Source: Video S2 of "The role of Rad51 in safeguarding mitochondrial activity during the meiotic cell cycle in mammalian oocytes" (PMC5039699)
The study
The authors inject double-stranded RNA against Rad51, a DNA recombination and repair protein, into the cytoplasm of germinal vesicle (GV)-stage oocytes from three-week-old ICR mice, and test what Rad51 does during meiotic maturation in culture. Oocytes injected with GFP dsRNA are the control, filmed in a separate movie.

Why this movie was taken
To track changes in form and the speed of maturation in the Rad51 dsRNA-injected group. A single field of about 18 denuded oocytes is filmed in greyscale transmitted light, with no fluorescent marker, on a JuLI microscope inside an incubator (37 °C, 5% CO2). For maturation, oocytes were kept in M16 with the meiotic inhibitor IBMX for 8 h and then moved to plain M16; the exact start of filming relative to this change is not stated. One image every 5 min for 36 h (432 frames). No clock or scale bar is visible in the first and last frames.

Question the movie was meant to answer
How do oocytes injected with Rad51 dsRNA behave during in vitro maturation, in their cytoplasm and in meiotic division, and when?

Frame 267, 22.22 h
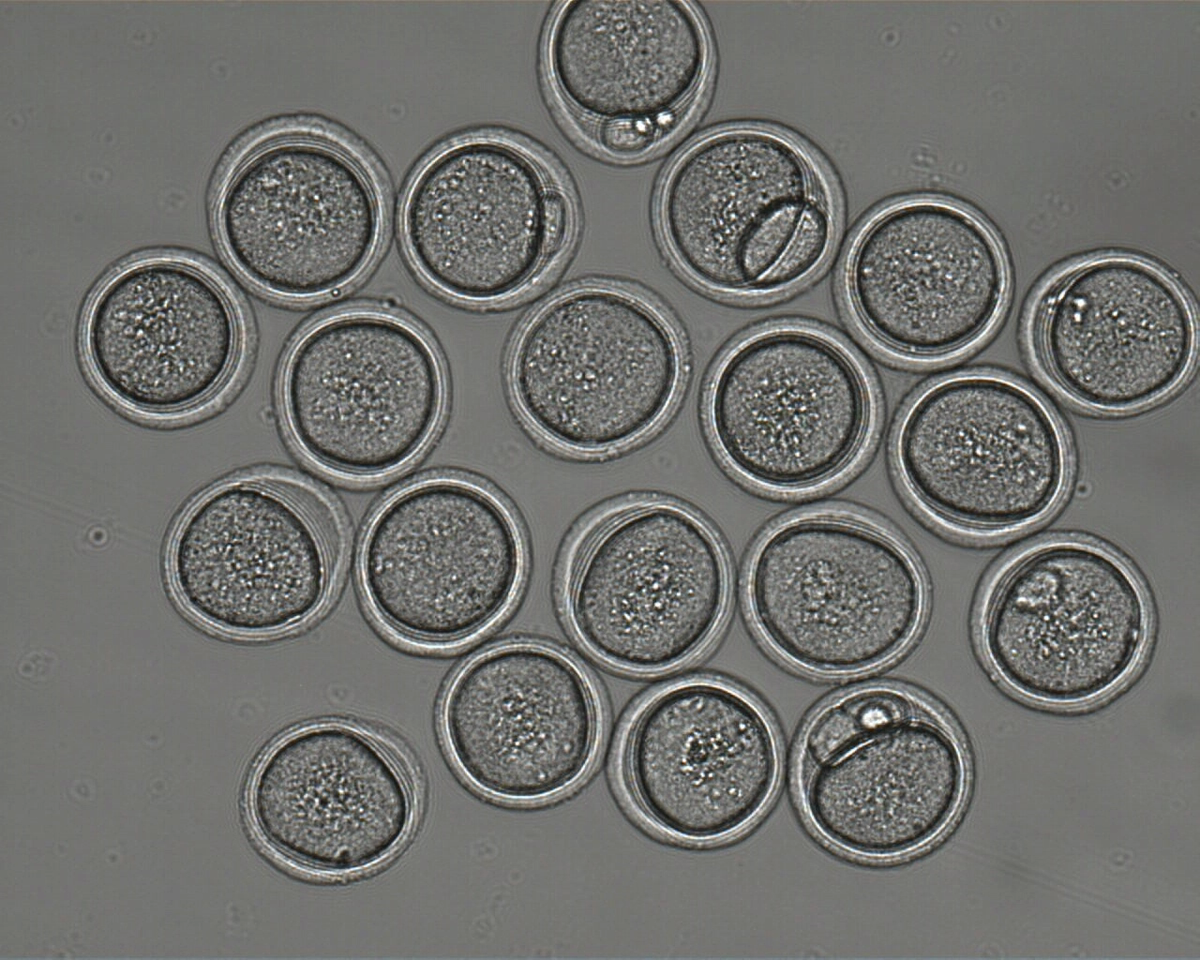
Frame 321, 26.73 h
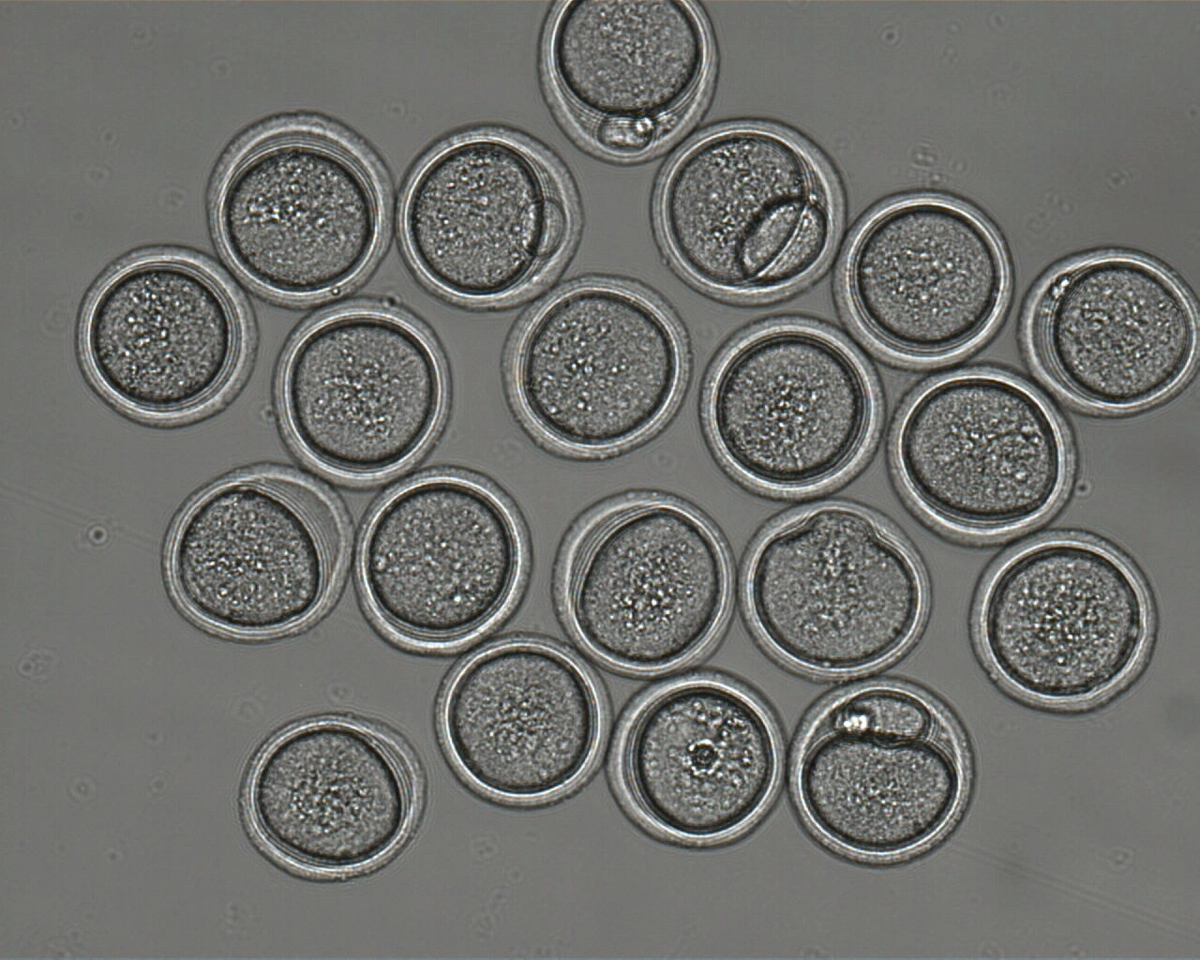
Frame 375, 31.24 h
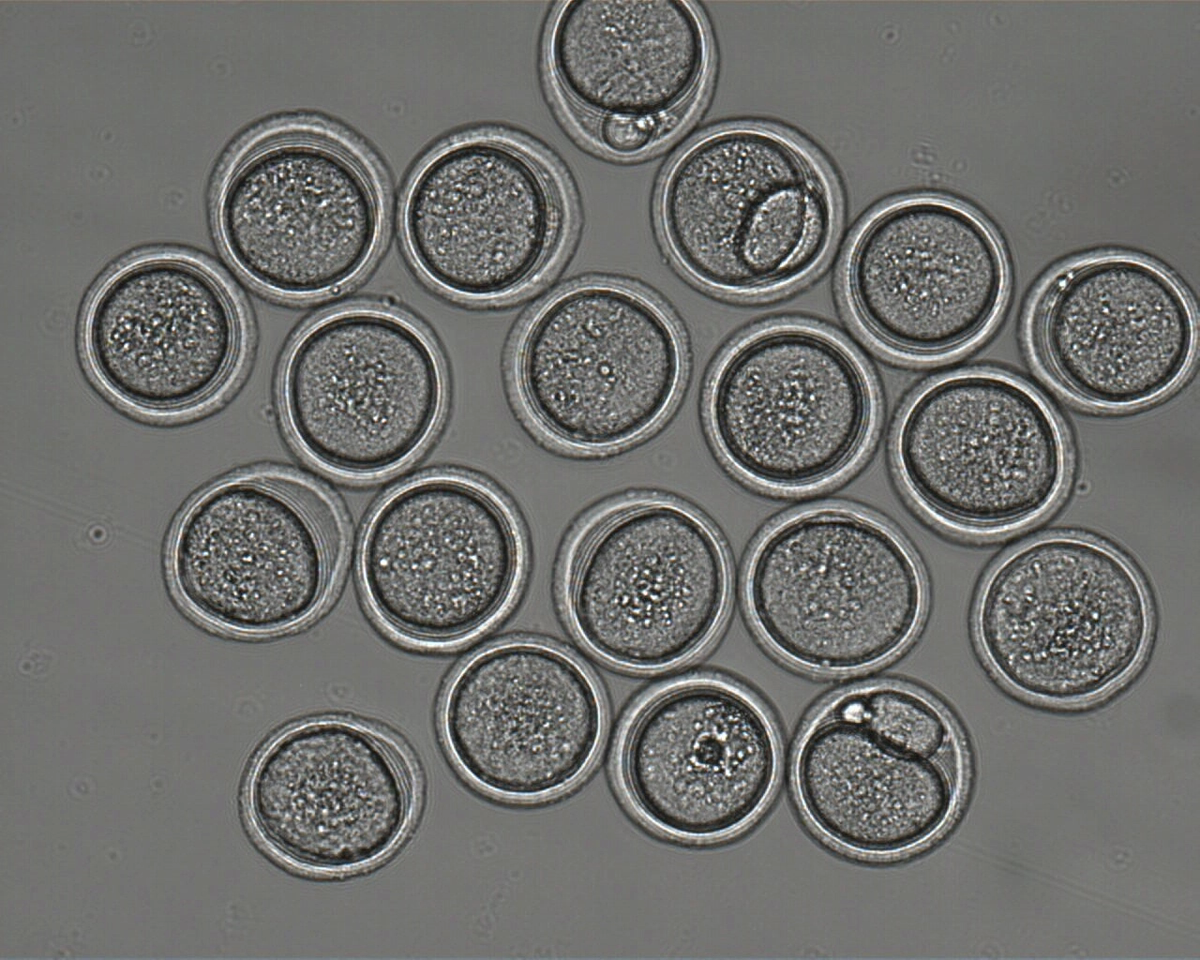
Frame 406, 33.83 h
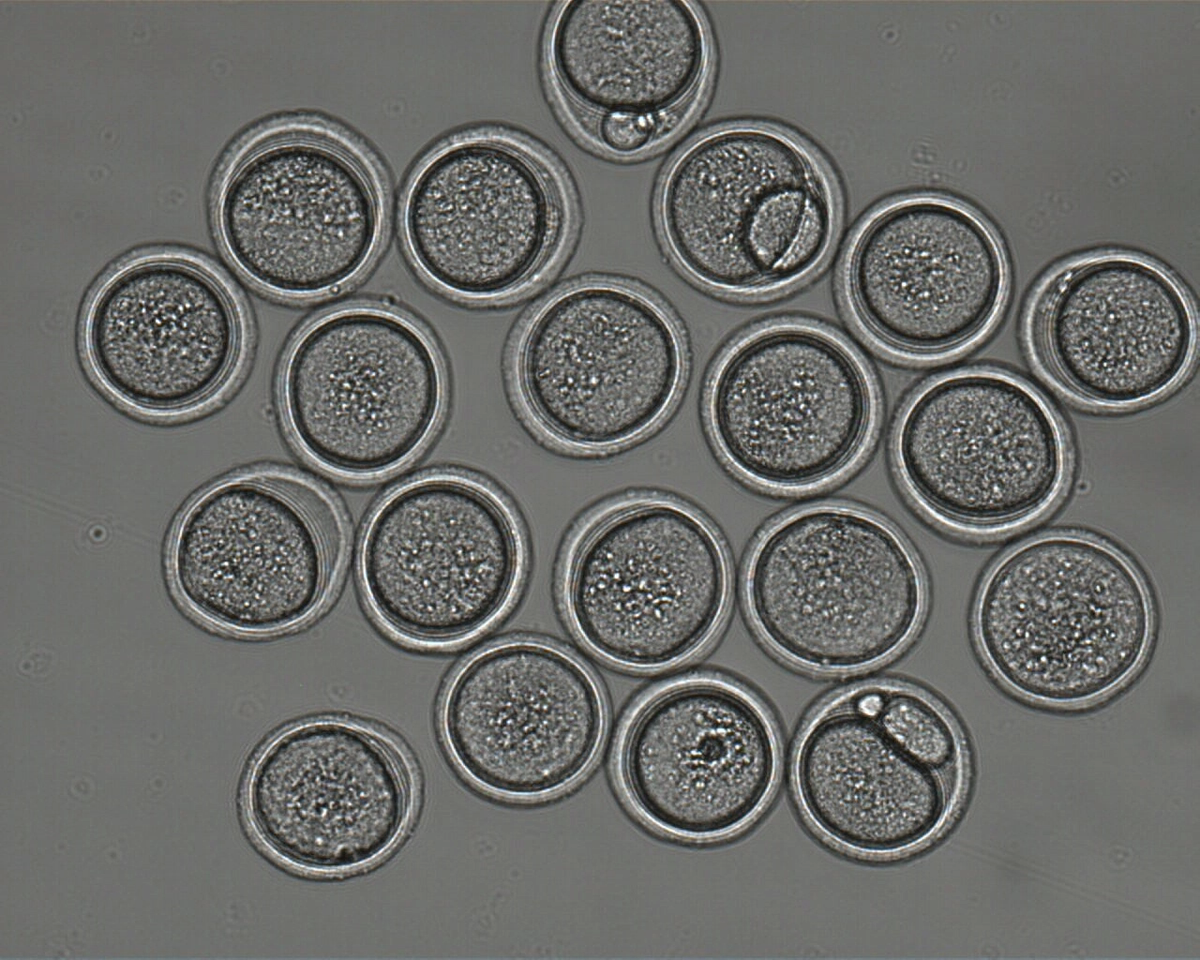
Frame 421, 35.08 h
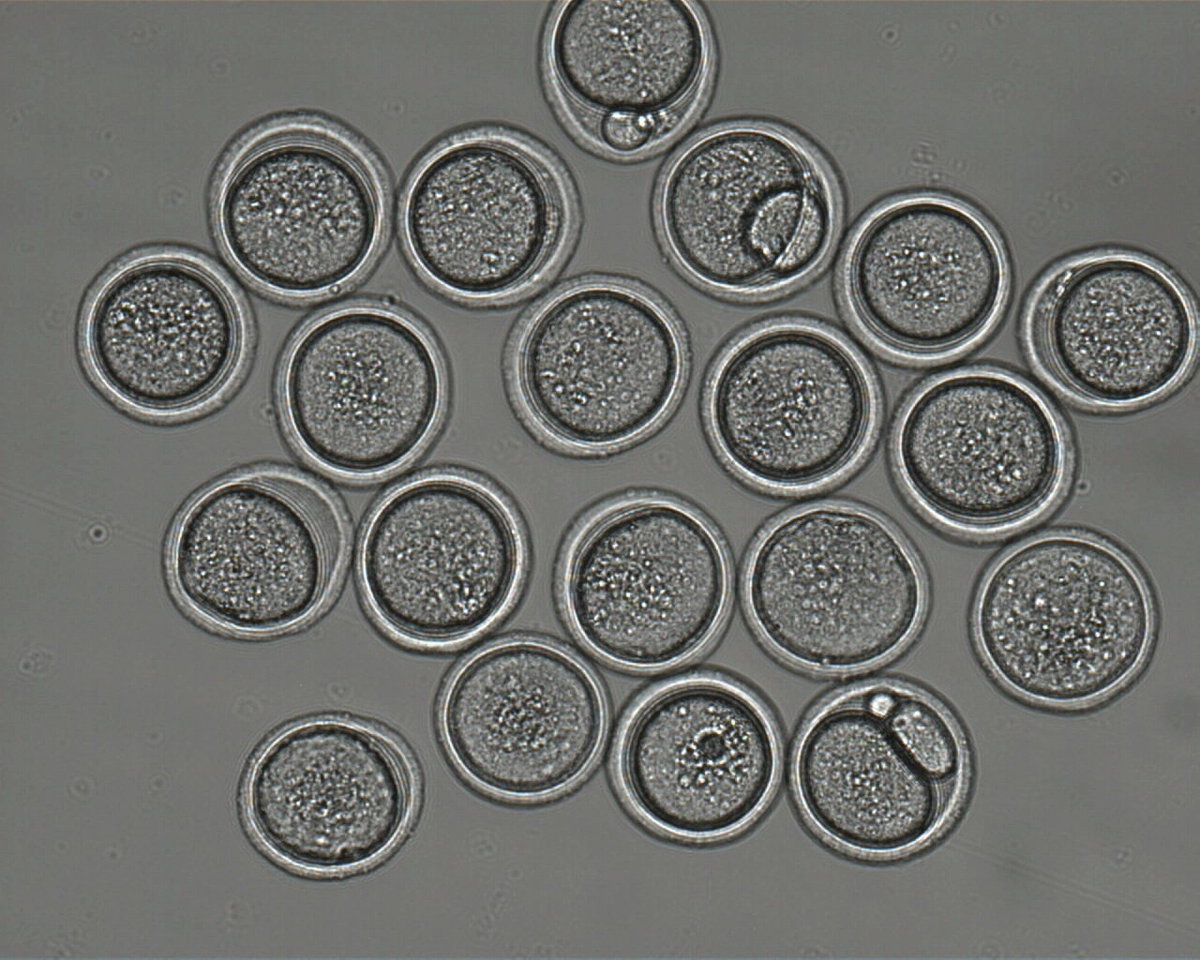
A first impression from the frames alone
A polar-body-like knob rises at about 24 h, stalls for hours and sinks back. Frames: an organelle streak reaches toward the upper cortex, a crease then a sharp-shouldered knob appears (about 23.4-24.6 h), it widens by 26.7 h and the outline is nearly round by 30.5-31.2 h. This oocyte had already blebbed and recovered at 14.5-15.0 h. Inference: a cortical spindle probably induced the bulge, but the contractile ring did not close. The slow stall and relaxation differ strongly from the brief violent first episode, so two modes of cortical activity occur in one cell.

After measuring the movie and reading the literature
An egg starts a polar body, then stops
One of 20 filmed mouse eggs injected to deplete Rad51 slowly pushed out a polar-body-like knob about eight hours after a brief bout of surface bubbling, did not pinch it off, and lost it again within about seven hours; the cause was not tested.

The deciding tests could not be run: there is no DNA or spindle label in this movie, and the control film stops at 16 h, before the event. What follows is one cell of 20, with its cause inferred.

A mouse egg makes a polar body in two steps: the surface over the chromosomes bulges, then a ring pinches the bulge off. This Rad51 dsRNA-injected egg appears to have done the first step very late and not the second.

The observation holds. Granules gather into a streak reaching the upper surface; contrast there doubles between 22.3 and 23.5 h, while the bottom of the cell is unchanged, although the upper-left sector was also granular. A crease appears at about 23.3 h and a sharp-shouldered knob by 24 h. It stands about 25 px high until 28 h, its tip against the zona. Its width at a fixed depth goes from 53 px to about 60, dips to 55 and returns to 58: no sustained narrowing, modest widening. The cap is gone by about 31 h. 'Sinks back' is incomplete, because the shoulders spread and rise before the tip disappears. The same egg had blebbed all over near 15 h and recovered. Drift and repeated frames are excluded.

None of 25 control eggs shows such a stalled knob in sampled frames; 23 make a polar body. One well-seen control polar body goes from first bulge to a sharp outline in 5-10 min, another within about 20 min. Yet about 4 of the 23 control polar bodies later vanish from view, so loss alone says nothing about Rad51.

The best guess, about 50%, is chromatin near the surface raising a cap without a working spindle midzone. Other eggs in the paper's Figs 3-6 often show DNA near the edge with little tubulin. Published work shows cap protrusion without microtubules, and protrusions that recede when the spindle collapses. Against it, spindle-free protrusions there were rare (3 of 16) and small, so a spindle may have been present for part of the time. A failed ring, late activation and a degenerating bleb remain open.

The paper reports failed cytokinesis and draws an arrested egg with a bulge, but neither its seven figures nor the passages read describe this late, slow, reversible event. It is a real, single-cell, new case of a known kind. Labels for DNA and tubulin, and a 36 h control film, would decide.

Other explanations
(a) Spindle present, delayed anaphase, contractile ring fails (the first reader's version): about 20%. For: the long plateau fits the need for a spindle in sustained protrusion. Against: no sustained narrowing. Not separable from the best guess without labels. 
(b) Spontaneous activation of an aged egg whose meiosis I failed at the 14.6-15.0 h blebbing, the knob being a second-polar-body-type cap: about 14%. For: the two episodes are about 8 h apart; cap protrusion follows activation. Against: no pronucleus recognised, though late frames are granular. 
(c) Passive bleb or degeneration of an ageing, injected cell at a weak spot: about 15%. For: the cell had a flattened upper-right face with free space from 2 h, and ends filling the zona; oocyte m also swells late, about 10%; no aged control exists. Against: the streak precedes the bulge, shoulders are sharp, shape holds for hours. 
(d) Focus, drift or splicing artefact: under 1%.

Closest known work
Nearest: PMC6168559 (opened), mouse oocyte MI: protrusions recede when the spindle is lost or only chromosomes remain at the cortex. Same: a protrusion that fails and recedes. Left as new: one Rad51 dsRNA oocyte in which such a bulge comes about 8 h after an earlier blebbing episode and holds for hours; unlabelled, so weaker evidence. 
PMC3179692 (opened), activated MII eggs: chromatin-induced cap protrusion is independent of microtubules; the midzone drives the furrow. No long stall in the parts read. 
PMC3690527 (opened, passages): chromatin-driven Cdc42 activity; blocking Cdc42 stops extrusion in 47 of 55. 
PMC3878103 (opened, passages): MKlp2 inhibition blocks extrusion; no regressing knob in those passages. 
PMC3072972 and PMC8448345: abstract openings only, not opened.

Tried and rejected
A first crop was aimed too low; one script ran out of memory. Area tracing of 17 oocytes jumped to the zona in several, including this one. The pocket in oocyte m at 19.5-22 h looked like a second knob but is a membrane fold or vesicle moving inward. Oocytes h and o show fragmentation remnants absorbed within 1-2 h. The 'neck only widens' claim from the crease chord was dropped after the fixed-depth width test. Earlier I counted two oocytes outside the montage; there are four, all with persistent polar bodies or fragments. Polar-body loss is not special to Rad51: by eye a polar body appears in 23 of 25 control oocytes, and in about 4 of those 23 it is no longer visible by frames 160-175; collapse, rotation out of view and reabsorption could not be told apart. Some control crops missed their targets.

